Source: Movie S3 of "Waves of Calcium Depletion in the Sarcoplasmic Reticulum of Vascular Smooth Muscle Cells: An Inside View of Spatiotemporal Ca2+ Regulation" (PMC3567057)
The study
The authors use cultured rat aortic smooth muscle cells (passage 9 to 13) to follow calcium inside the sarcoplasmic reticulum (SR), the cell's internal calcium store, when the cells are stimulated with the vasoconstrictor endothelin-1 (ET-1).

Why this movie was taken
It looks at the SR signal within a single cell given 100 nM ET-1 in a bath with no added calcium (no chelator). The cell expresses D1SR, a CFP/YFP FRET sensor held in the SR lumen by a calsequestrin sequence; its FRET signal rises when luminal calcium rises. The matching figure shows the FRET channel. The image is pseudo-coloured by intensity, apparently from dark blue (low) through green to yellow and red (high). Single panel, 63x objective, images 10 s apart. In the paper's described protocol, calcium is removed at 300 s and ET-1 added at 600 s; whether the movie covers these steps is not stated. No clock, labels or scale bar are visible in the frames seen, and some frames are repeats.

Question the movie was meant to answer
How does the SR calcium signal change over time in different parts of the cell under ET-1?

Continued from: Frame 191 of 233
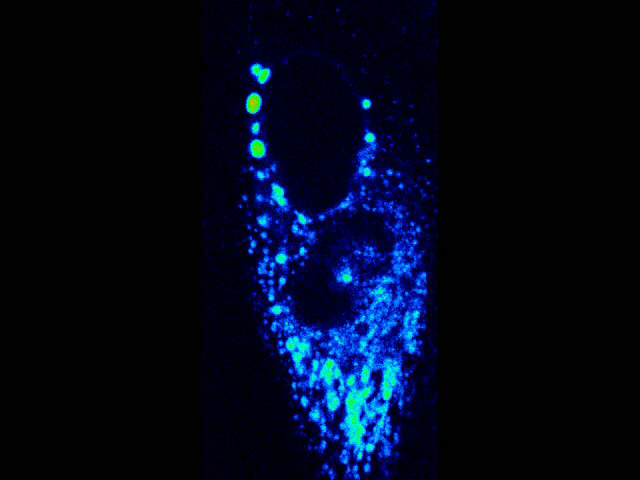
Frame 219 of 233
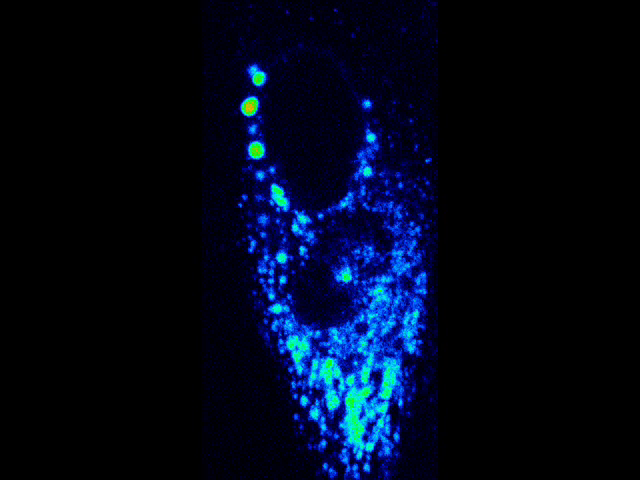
The separated SR bodies now behave differently from one another, while the store as a whole stays loaded. Over what are three new time points, the outer bead's inner lobe rounds up and stays bright as its other lobe fades. The small bead between the large body and the compact cluster also dims stepwise, as does the lone bead on the opposite flank. These small bodies are probably slipping out of the optical section as the vacuole grows. Calcium loss from small, poorly refilled stores would look similar, but one FRET channel can't separate the two.

The large body tilts and rounds, and its core weakens before strengthening in the last step. Strong spots in the dense network beyond the nucleus also brighten then, recovering about a third of the last note's dip. The bath beyond the cell brightens in the same step, so this rise fits overall brightness or focus better than SERCA reuptake. A steadily deepening, store-wide depletion is unlikely.

The faint D1SR arch holds nearly still while the beaded flank edges outward, so vacuole growth has become slow. Store-wide ET-1-driven emptying is still not evident.

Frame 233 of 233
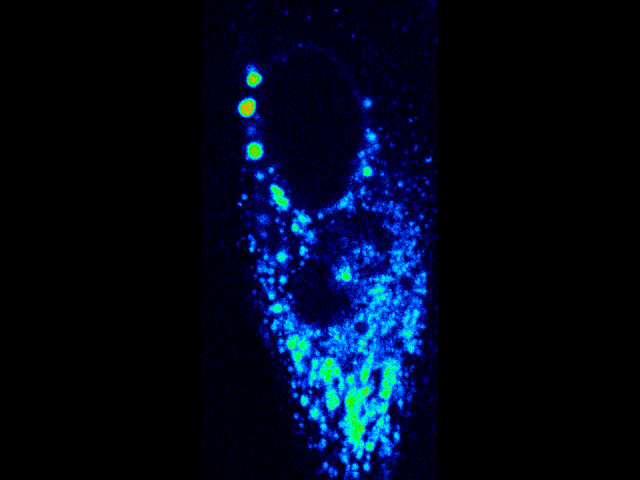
The SR ends the movie with D1SR still strong in its separated bodies and in the dense network beyond the nucleus. In two new time points, D1SR first dips slightly across the cell, then rises by about an eighth: the large body's strong core widens, the outer bead gains one, the compact cluster brightens, and strong spots return at the opposite end. The nuclear interior and the bath beyond the cell brighten too, so overall brightness or focus explains much of this. The outer bead's larger gain may reflect local refilling, but better centring in the section would look the same.

The small bead between the large body and the cluster keeps fading despite the rise, so leaving the section or losing calcium locally both remain possible. A thin D1SR line arches more clearly over the probable vacuole, which barely enlarges and is now nearly the size of the nucleus. The nuclear lobe beside it is no longer clear of signal.

Over the whole movie, no sustained store-wide emptying appears. The lasting change is regional: D1SR disappears from the enlarged compartment. Displaced SR explains this best, because its rim SR moved outward, but the authors title a similar area in another cell a depletion wave, and one FRET channel can't exclude a local calcium fall.

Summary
Smooth muscle cells store calcium in the SR. SERCA loads it, calsequestrin buffers it and IP3 receptors, normally opened through ET-1 signalling, release it. With no added external calcium, refilling depends largely on recycled calcium. The frames carry no clock and most repeat; there are 32 distinct images, so about 310 s at 10 s intervals.

At frame 1, D1SR shows a loaded, net-like store, dense toward both ends of the cell. A small dip had reversed by frame 31. At frame 38, the sixth image, D1SR vanished from a sharp circle above the nucleus. This compartment, probably a fluid-filled vacuole, grew fastest at first, more slowly after about frame 90 and hardly at all after about frame 191, ending nearly as large as the nucleus. SR at its rim moved outward with it while distant SR stayed put. Between frames 126 and 168 SR on its flank became separate rounded bodies, several still bright at frame 233. The dense network beyond the nucleus rose and fell by 5-15% per step without sustained emptying.

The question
The movie answers this partly. D1SR did change differently by region. The half above the nucleus lost about 40% of its total signal relative to the opposite end, mostly where the compartment opened (frames 38, 53, 90). Rounded bodies at its edge held or gained strong signal (frames 154, 233), and the dense network at the opposite end stayed fairly strong.

Two readings compete. The authors title a companion movie of another cell an ET-induced SR calcium depletion wave; there a similar dark area also appears at the sixth image, spreads, then stops. By that reading, this compartment is SR emptied by ET-1 in a spreading zone. Against it, signal inside falls to the level of the sensor-free nucleus, although emptied SR should keep its sensor and some fluorescence, unless the display hides it. Rim granules are also pushed outward, in both cells. I therefore favour physical exclusion, perhaps with local calcium loss. The matching onset makes a link to ET-1, or to something else shared by the two recordings, plausible.

The cell-wide swings are weak evidence about calcium, because the nucleus and the cell-free bath rise and fall with them. Without a CFP channel or ratio, a marked ET-1 time or an unstimulated cell, I can't separate calcium from structure or prove that ET-1 caused any change.

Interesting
1. The compartment swells for most of the movie and carries the beaded flank slightly beyond the cell's earlier edge. It could be a macropinosome, swollen SR or a zone combining calcium loss with SR displacement. I am fairly sure of the expansion, unsure of its identity and cause. Test with a calcium-insensitive SR marker, fluid-phase dextran, a membrane dye and z-stacks, with and without ET-1.

2. SR tubules appear to bead and separate without losing D1SR signal. In neurons, ER breaks into isolated vesicles after glutamate, reversibly after milder NMDA stimulation, and independently of ER calcium level (PMC2668765). Detached bodies here could keep calcium independently, or unresolved threads could still link them. I am fairly sure of the reshaping, unsure of isolation. Test by photobleaching one body, imaging CFP/YFP ratios, then blocking SERCA with thapsigargin.

3. The nuclear lobe next to the compartment fills with haze after about frame 105, while the far lobe stays clear, and its near edge retreats slightly. I am fairly sure of the change, unsure of the cause: the nucleus may be indented or tilted, or SR may now overlie it. A DNA dye with z-stacks would distinguish these.

